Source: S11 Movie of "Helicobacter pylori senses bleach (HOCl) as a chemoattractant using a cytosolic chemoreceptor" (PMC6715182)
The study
H. pylori is a swimming bacterium that colonises the human stomach. The authors ask whether, and through which chemoreceptor, it senses hypochlorous acid (HOCl, bleach), an antimicrobial oxidant made by neutrophils in inflamed tissue. They combine assays on purified signalling proteins with films of live bacteria.

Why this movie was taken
It is a point-source micropipette test on the wild-type strain PMSS1, used alongside strain G27. Two panels side by side: left, pipette filled with buffer only (500 mM phosphate buffer, pH 6.7); right, pipette with 10 mM HOCl in the same buffer (labelled NaOCl, the stock it is made from). The bacteria are unlabelled; there is no fluorescent marker. A baseline is filmed, then the micropipette is lowered into the swarm and releases solution in a gentle constant flow (30 hPa). Inverted microscope, 40× objective, 37°C, captured at 30 frames per second; no clock is printed and playback speed is not stated. Scale bar 10 µm.

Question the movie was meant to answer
Does the number, distribution or swimming of the bacteria around the pipette change over time, and does this differ between buffer and HOCl?

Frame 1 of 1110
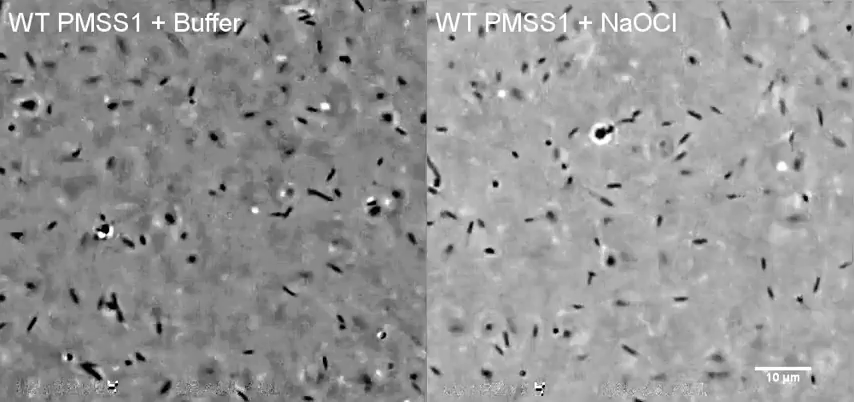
Both panels hold a baseline population of *Helicobacter pylori*, dispersed through the fluid with no pipette in view and no sign of gathering or clearing. Their density looks broadly similar, so each field can serve as its own reference. The unstained cells stand out dark by their refractility: many are rods about 2–3 µm long, pointing in all directions. The compact round bodies could be rods seen end-on or coccoid cells, and the blurred ones lie above or below focus, so this is a slice through a three-dimensional swarm. A few cells touch in clumps or bent pairs. One frame cannot show who is swimming.

From other work, *H. pylori* swims with a tuft of sheathed polar flagella, driven by ion-powered rotary motors. Chemoreceptors control the kinase CheA, which phosphorylates CheY; CheY-P acts on the motors to promote reversals. By comparing conditions over time as they swim, cells bias their runs toward attractants or away from repellents.

The pipette will create a gradient, steepest near its tip. Buffer controls for flow, phosphate and mechanical disturbance; the other panel adds HOCl, an oxidant that could act as a repellent, an attractant, or simply a poison. Steered swimming should redistribute cells, whereas poisoning should leave them immobile in place.

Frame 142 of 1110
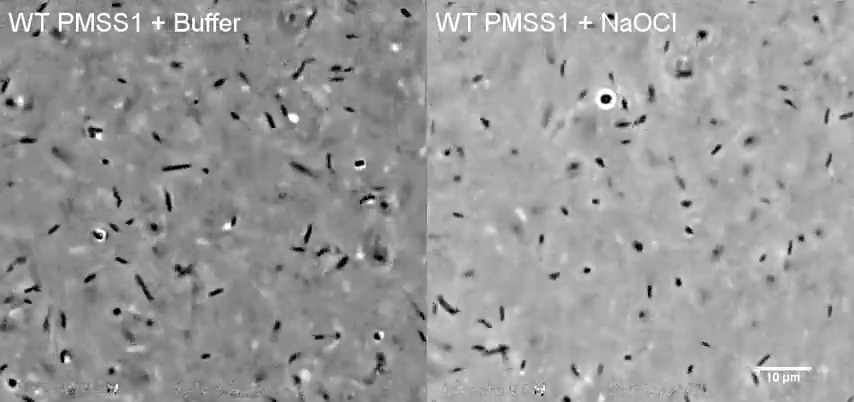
Most of the bacteria in both panels are swimming, which the first frame could not show. Rods are replaced or reoriented from one sampled moment to the next, while a haloed body in the buffer panel stays almost fixed. In the HOCl panel another haloed body, at first touching a few rods, drifts only about 6 µm over the whole interval, so slow flow cannot account for the reshuffling around it. That body is probably a passive cell, clump or particle.

Headings remain mixed, with no shared direction, clear zone or cluster. This fits unstimulated swimming, with motors presumably driving runs and reversals at their resting CheY-P level. The HOCl panel has somewhat fewer sharp cells at the end, but cells moving through the thin focal plane could explain that, and no pipette is visible, so I would not call it a response.

Several buffer-panel rods reach about 5 µm; they may be predivisional cells, end-to-end pairs or motion-smeared swimmers.

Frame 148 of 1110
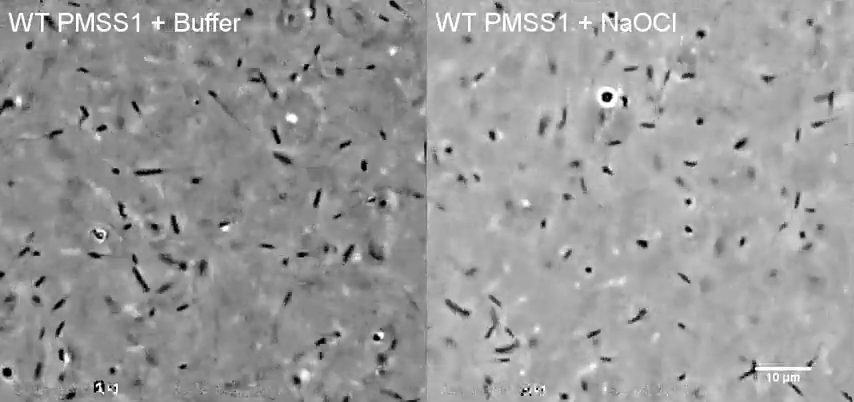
The swarm is still swimming freely, and over these few frames single bacteria can be followed. In the buffer panel, a rod 5–6 µm long glides about 3.6 µm along its own axis at nearly constant length. If each movie frame is one camera frame, that is roughly 18 µm/s, within the usual *H. pylori* range. A shorter rod below the haloed body covers almost the same distance in almost the same direction, while another nearby heads diagonally away, so these cells are driven by their own flagella rather than carried together by flow.

The gliding rod stays sharp, so motion smear is unlikely to explain its length; a predivisional cell or end-to-end pair fits better. Another long rod mostly pivots in place, tilting and swinging back, probably through body wobble or contact with neighbours.

Several compact round cells in the HOCl panel hardly move while rods around them shift. They may be non-motile, coccoid, or swimming along the viewing axis. Neither panel shows a pipette, clearing or gathering, so this remains baseline behaviour.

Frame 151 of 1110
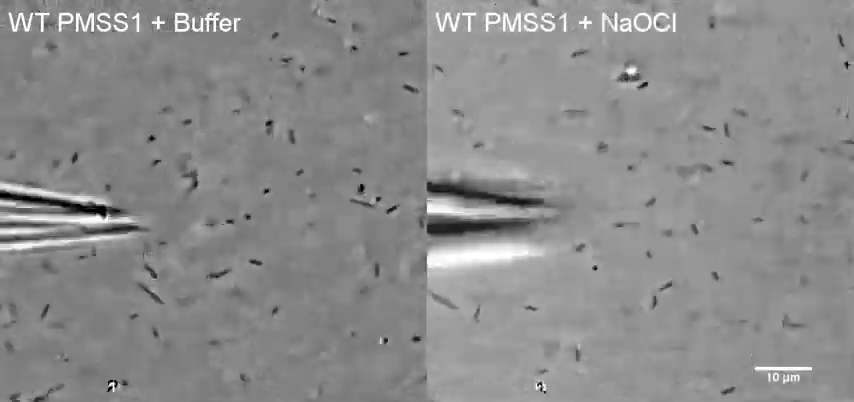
The bacteria now face the point source, but neither population has visibly responded. The micropipette is present in both panels within three frames, and the fields around it no longer match, so the film has been cut here and an unknown time has passed. Individual cells cannot be followed across this step. Sharp cells are fewer and fainter in both panels at the same moment as the whole image loses contrast, so the drop reflects the new scene and imaging rather than HOCl.

Rods still point in mixed directions, with several within roughly 5–10 µm of the tip in either panel. There is no clearing or cluster, making this a useful near-starting distribution.

If solution is flowing, small molecules should diffuse tens of micrometres within about a second. At pH 6.7 most of the oxidant should be HOCl rather than hypochlorite, diluted and partly consumed as it spreads. Receptor signalling and swimming would then have to redistribute the cells. The HOCl pipette is still blurred, so it may not yet have settled in the plane of these cells.

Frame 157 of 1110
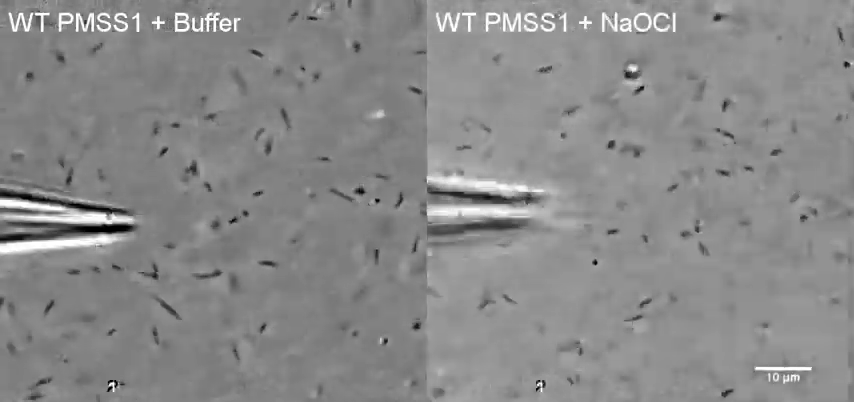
The bacteria in both panels keep swimming in mixed directions, without an avoidance or attraction response yet. Beneath the HOCl pipette, one short rod advances about 4 µm, while its neighbour mostly pivots nearby. If each movie frame is one camera frame, that is about 20 µm/s, so this cell's motors still drive normal speed. A long buffer-panel rod glides a similar distance, about 4 µm, along its axis.

A compact body about 11 µm from the HOCl tip moves only about 1 µm, so no strong outflow is sweeping cells away there. Rods also remain near both tips. Any oxidant arriving has therefore not visibly halted or displaced the population in this brief interval; receptor signalling could begin before redistribution becomes measurable.

The HOCl pipette is still changing focus as it settles, so the gradient these cells meet may not yet be steady.

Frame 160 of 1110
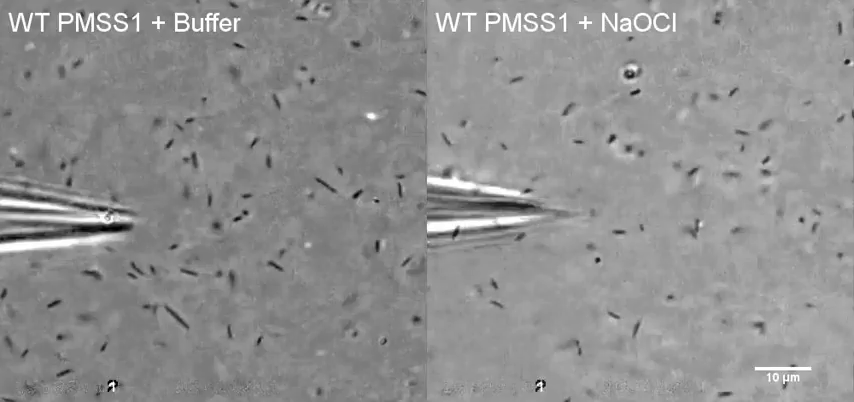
The bacteria around both tips are still swimming normally, and three movie frames are probably too short for a gradient response to reshape the swarm. Ahead of the HOCl pipette, one rod advances about 4–5 µm on an oblique path away from the tip, and a neighbour covers about 3 µm outward. A third rod moves about 2 µm partly back toward the tip, so this is not coordinated escape. Three rods farther ahead converge and partly overlap in a V shape, which could be a chance crossing at different depths rather than adhesion. In the buffer panel, long rods also glide about 2–4 µm.

The compact body about 11 µm from the HOCl tip shifts less than 1 µm, again arguing against outflow carrying these cells. A faint, out-of-focus round body lies closer, about 6 µm ahead of the tip, and is not swept outward either. Nothing so far suggests that oxidant has cleared this zone.

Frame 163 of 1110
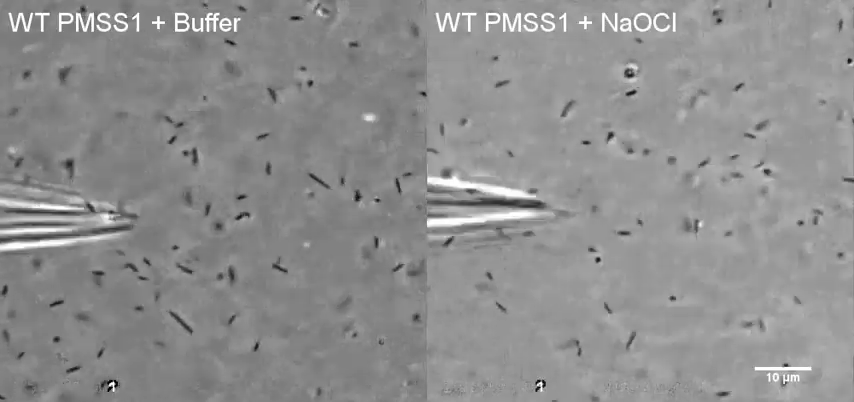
The bacteria in both panels are still swimming independently, and no gradient response is visible yet. Beneath the buffer tip, one short rod moves about 2 µm while the two rods beside it move 1–2 µm in roughly the opposite direction. Outflow would push close neighbours the same way, so their own flagella must dominate. Two rods farther up swing together into a V, much like the grouping seen ahead of the HOCl tip, so such encounters need no oxidant.

In the HOCl panel, two rods about 20 µm below the tip diverge: one advances about 1.5–2 µm back toward it, the other about 2.5 µm away. The motors are therefore still running, and headings show no shared bias. Any receptor signal reaching CheY-P would have to persist over many runs before redistribution became measurable.

The faint round body about 6 µm ahead of the HOCl tip moves less than 1 µm, so outflow there is weak too.

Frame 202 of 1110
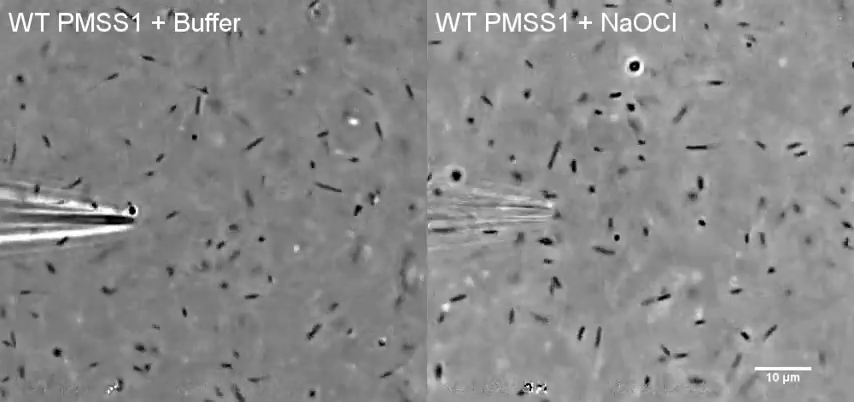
The bacteria are still swimming in both fields, with no sustained gathering or clearing around either tip. One long buffer-panel rod glides along its axis, away from the tip, for about 15 µm before I lose it, without a visible reversal. Another shows what a reversal looks like without oxidant: it swims about 10 µm along its axis, stops near frame 181, and backs along nearly the same line for about 13 µm by the end. Such spontaneous reversals, set by resting CheY-P, are the behaviour a gradient would have to bias.

Above the HOCl tip, one long rod advances about 8 µm, ending roughly 10 µm from the opening. That approach argues against blanket repulsion or rapid paralysis, but one cell cannot establish attraction.

More sharp rods appear in the HOCl panel at frame 201, but the whole picture's contrast steps up in that instant while the same rods stay recognisable, so this is a display change rather than arrival of cells.

The compact body drifts about 5 µm, mostly around the HOCl tip rather than outward, indicating weak local flow.

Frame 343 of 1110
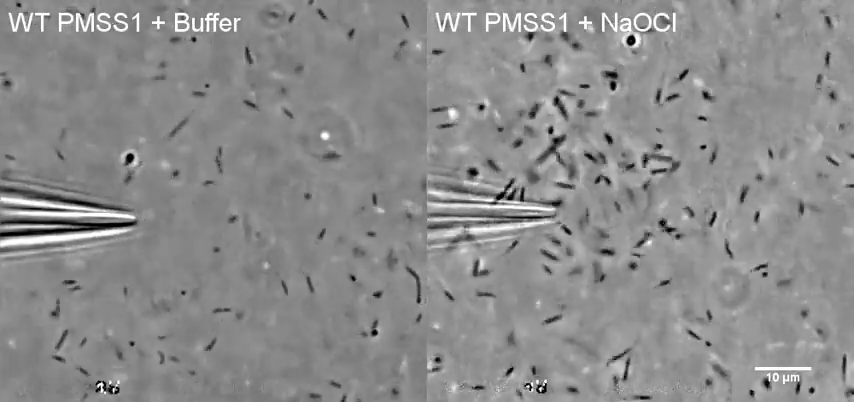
The bacteria are now gathering around the HOCl source, the first sustained difference from buffer. Rods become denser beside and ahead of the tip from about frame 249, are crowded by 273–296, and then form a broader cloud reaching about 20 µm out. Sharp cells within 20 µm ahead of the tip rise from about 12–14 to 23, and the whole field gains cells as well, so swimmers are arriving from outside the field or focal plane. If each movie frame is one camera frame, this took a few seconds, consistent with swimmers crossing tens of micrometres.

Haloed bodies are not drawn to the tip, arguing against inflow. Numbers near the buffer tip stay low and flat, apart from a small drop around frame 211, where that panel's contrast also steps, so I would not read it as clearing.

This looks like attraction. From other work, an attractant makes *H. pylori* reverse less often and favour its faster, flagella-behind swimming [PMC7834020]; here a receptor probably lowers CheA activity and CheY-P as cells swim up-gradient, extending those runs. Poisoned cells could also accumulate by stopping, but the rods keep changing position and orientation, so mass paralysis is unlikely. Which receptor acts is not shown, and HOCl may be diluted or converted to other oxidants before cells sense it.

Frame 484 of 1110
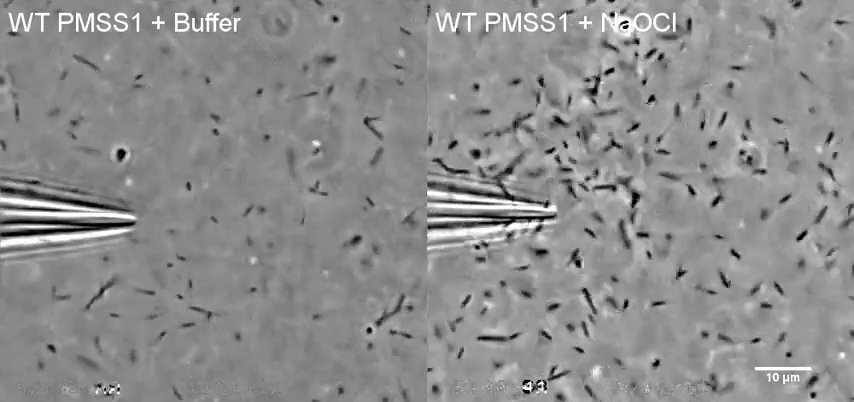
The bacteria keep accumulating around the HOCl source, and the attraction now looks sustained rather than a passing surge. The cloud fills in and spreads beyond about 20 µm, densest above the pipette, while sharp rods also increase farther out, consistent with continuing recruitment from outside the field or focal plane. Near the buffer tip, rods stay sparse, with no comparable build-up or progressive clearing.

Rods in the cloud repeatedly change position and orientation, even within a few micrometres of the opening and over the pipette shaft. A chain-like line of rods above the pipette rearranges and is gone by the end, suggesting brief contacts or overlap rather than firm aggregation. Haloed and compact bodies drift only a few micrometres, so flow is not gathering the cells.

The cloud's breadth probably reflects biased arrival balanced by continued swimming away. Receptor saturation, or avoidance of the strongest dose at the opening, could also keep it loose; the small gap ahead of the tip varies too much to decide.

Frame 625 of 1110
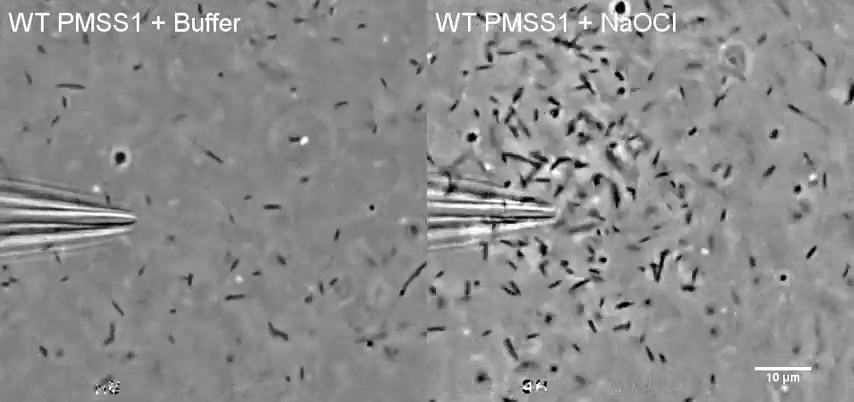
The bacteria are now concentrating around the HOCl source instead of spreading outward. Rods become crowded below as well as above the tip by about frame 601, while the far field ahead of it thins from frame 484 onward. Near rods stay sharp as distant ones dwindle, so focus alone is unlikely; the swarm is probably drawing in its neighbours and retaining them. Buffer-panel rods remain sparse around their tip.

A haloed body ahead of the HOCl tip drifts steadily about 17 µm sideways and slightly away, more flow than I described earlier, but in a direction that would not gather cells there.

Rods enter and leave the small gap at the opening, which weakens the idea of a lasting avoidance zone. Their groupings keep changing, so the cells are not simply paralysed. Retention probably comes from suppressed reversals up-gradient and renewed reversals as cells swim out. *H. pylori* lacks the CheR/CheB methylation system known from other bacteria; its CheV proteins may help adjust sensitivity, but this film cannot test that.

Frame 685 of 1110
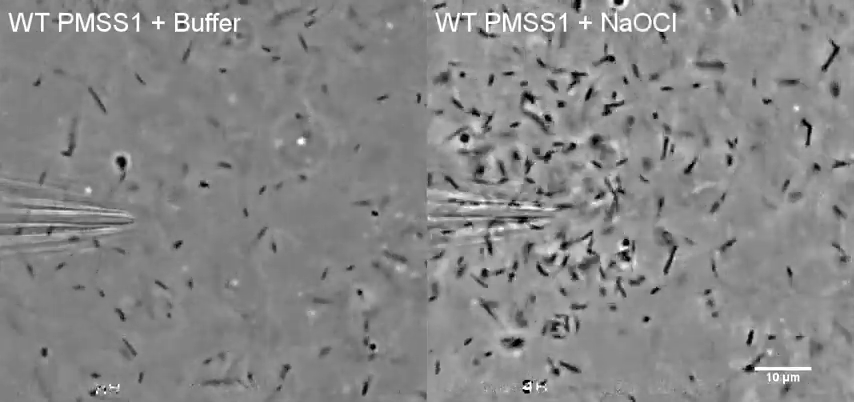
The bacteria are still held around the HOCl source, in a loose, constantly exchanging cloud rather than a tightening one. Rods remain crowded above and below the tip, with their arrangement remade from one sampled moment to the next. The zone just ahead of the opening is nearly bare around frame 645, holds several short rods by 665, then thins again, which fits cells swimming in and out better than a lasting avoidance zone.

The fluid more than about 30 µm ahead does not refill: sharp rods there hold steady and then thin a little further by 685, while numbers within 20 µm change little. Retention near the source therefore persists. Both pipettes lose contrast toward the end, so part of the late thinning may be imaging, and I would not call the looser look dispersal.

Buffer-panel rods stay sparse and form no cloud. Haloed bodies near either pipette barely move, so flow is not holding the HOCl swarm there. Continued swimming suggests that, so far, the oxidant reaching most cells is sensed without disabling their motors.

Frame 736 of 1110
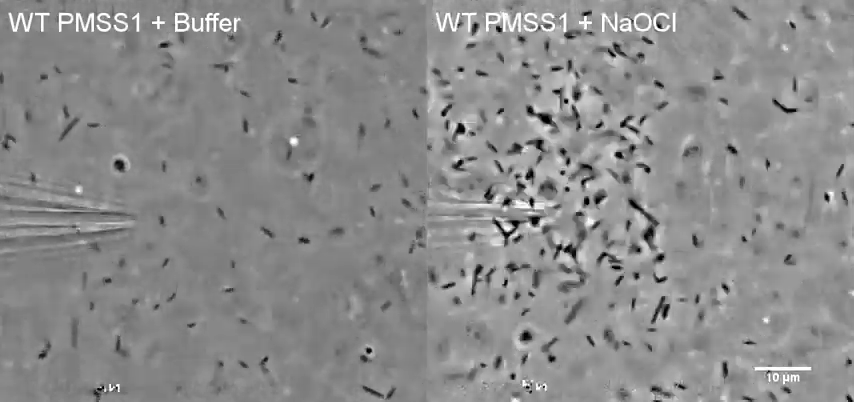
The bacteria are still concentrated around the HOCl source, and the swarm now fills the space ahead of the opening more fully. Rods crowd there by frames 693–702, thin partly, and are dense again at 736, when the cloud has a fairly distinct edge about 20 µm out with fewer sharp rods beyond. That supports retention over dispersal and further weakens a stable avoidance zone. The edge may mark where the gradient becomes too shallow to bias swimming strongly.

Most rods rearrange from one sampled moment to the next. By contrast, one long rod at the cloud's edge only creeps outward about 2.5 µm between frames 719 and 735 while its tilt swings by some 20°, and a bent cell farther out mostly turns and drifts. These may be weak swimmers or passive cells; the bent one's distance from the tip makes strong poisoning a less obvious cause.

The buffer swarm remains sparse. One long rod there lingers against a haloed body, then leaves, so a brief pause needs no oxidant.

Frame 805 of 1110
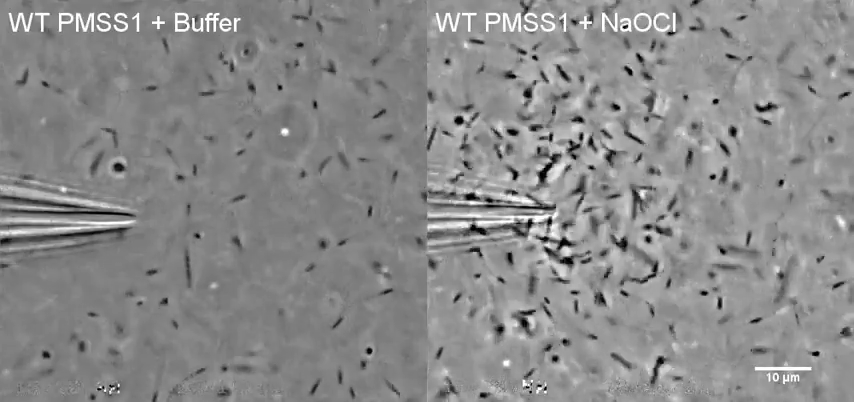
The bacteria remain gathered around the HOCl source, but as a shifting population without a fixed border. The roughly 20 µm edge blurs by frame 759 as rods appear beyond it, which weakens its reading as a gradient threshold. At frame 805 rods are still densest around and ahead of the tip, including just below the opening. Exchange with the surrounding fluid probably continues, with biased swimming making cells stay longer near the source.

The long rod creeping along the edge now advances about 6–7 µm outward, roughly along its own axis, by frame 759. A compact body close by drifts outward only about 1.5 µm over the last 18 of those frames, so gentle outflow is probably present but cannot account for the rod's travel; it is more likely a slow swimmer. Outflow would oppose the gathering, and a compact body near the pipette shaft barely moves, giving no sign of inflow.

The buffer swarm stays sparse. What is probably one long rod swims past its tip, about 8 µm away, covering nearly 20 µm between frames 782 and 805 without pausing. Both pipettes sharpen, so small changes in visible cell number are unreliable.

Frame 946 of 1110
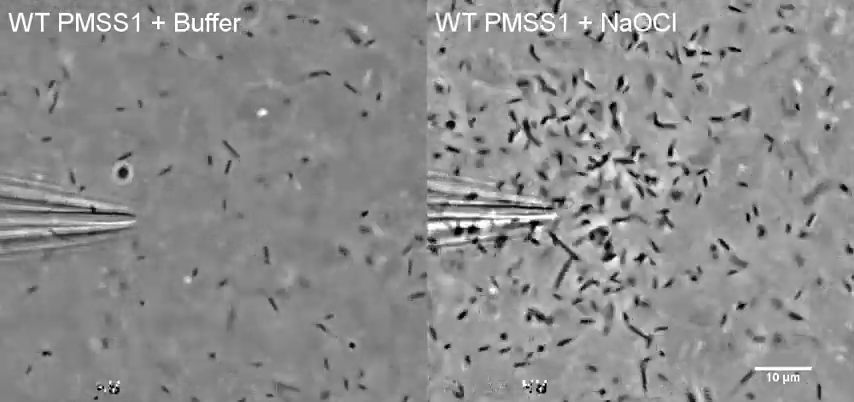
The bacteria are still holding a dynamic swarm around the HOCl source, with no sign that attraction fades or turns into escape. Rods remain dense above, below and ahead of the tip. The patch just ahead of the opening thins around frame 899 but is crowded again by 923–946, another short-lived gap rather than a stable avoidance zone. Such turnover fits a rough balance between cells arriving and cells swimming out.

One compact body beside the HOCl pipette stays recognisable throughout, moving only about 1–2 µm, whereas the swarm's arrangement within 20 µm is almost wholly remade within about 16 frames, at least as fast as before the pipette came. A growing pool of paralysed cells should slow that turnover, and it has not, though occasional immobilised cells would be easy to miss, especially as fixed background appears to have been subtracted from these images.

Buffer-panel rods also keep changing position but remain sparse, so phosphate, flow and the pipette alone do not reproduce the gathering. Crowded cells may also consume some oxidant, softening the dose their neighbours meet, but this film cannot measure that.

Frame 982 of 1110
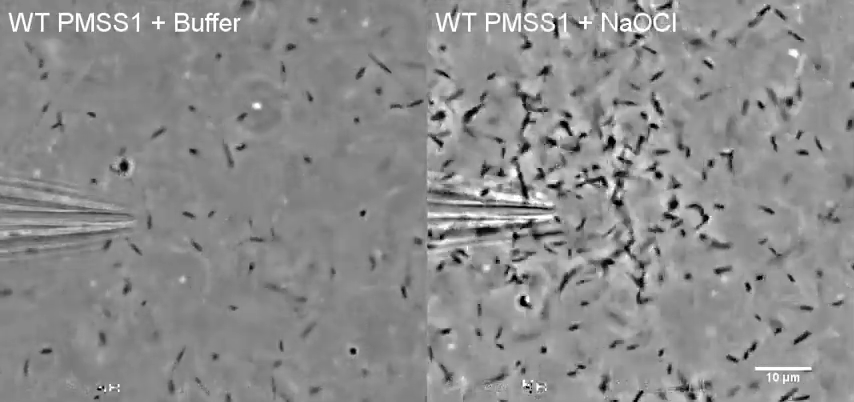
The bacteria continue to hold their swarm around the HOCl source, with attraction still balanced by free swimming. Rods remain dense above and below the tip and sparser beyond roughly 25–30 µm. A pocket reaching about 9 µm ahead of the opening, well occupied at frame 964, is thinly populated by 976–982. Given how often this patch has refilled, I would not read it as late repulsion.

Some rods linger near the source. One long rod just below the tip slips only about 3 µm along its axis between frames 946 and 958, and what appears to be another stays against the upper shaft from about 970 to 982. They may be slowed by glass contact, crowding or local oxidant damage. The rods lined up ahead of the tip at 982 form no such line at 976, so overlap or brief contact is likelier than firm aggregation.

Buffer-panel rods pass near their tip but still do not accumulate, keeping the contrast between the two sources.

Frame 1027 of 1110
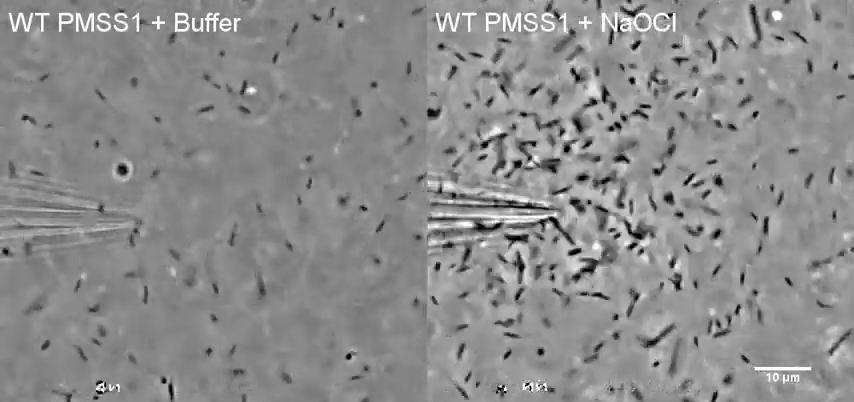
The bacteria still hold a mobile swarm around the HOCl source, and its cells remain able to swim. The thin pocket I noted ahead of the opening refills by about frame 997 and stays occupied, so late repulsion again looks unlikely. The line of rods there at 982 is gone by 989, supporting brief contact or overlap.

Outside the densest zone, three long rods are trackable. The longest, 7–9 µm, glides about 14 µm along its own axis between frames 1003 and 1027, roughly 17 µm/s if movie and camera frames match. Another moves about 4 µm obliquely along the underside of the swarm between 1011 and 1023 before it merges with neighbours, and a third, far from the source, travels about 9 µm outward in 30 frames. They head in different directions, so flagella rather than shared flow probably drive them. The longest rod keeps an ordinary speed, so neither length nor general oxidant damage need be slowing these cells.

A long rod stays near the upper shaft until about 1019, possibly the one seen earlier, and is absent by 1027; if it is one cell, its pause was not permanent. Buffer-panel rods pass their tip without gathering.

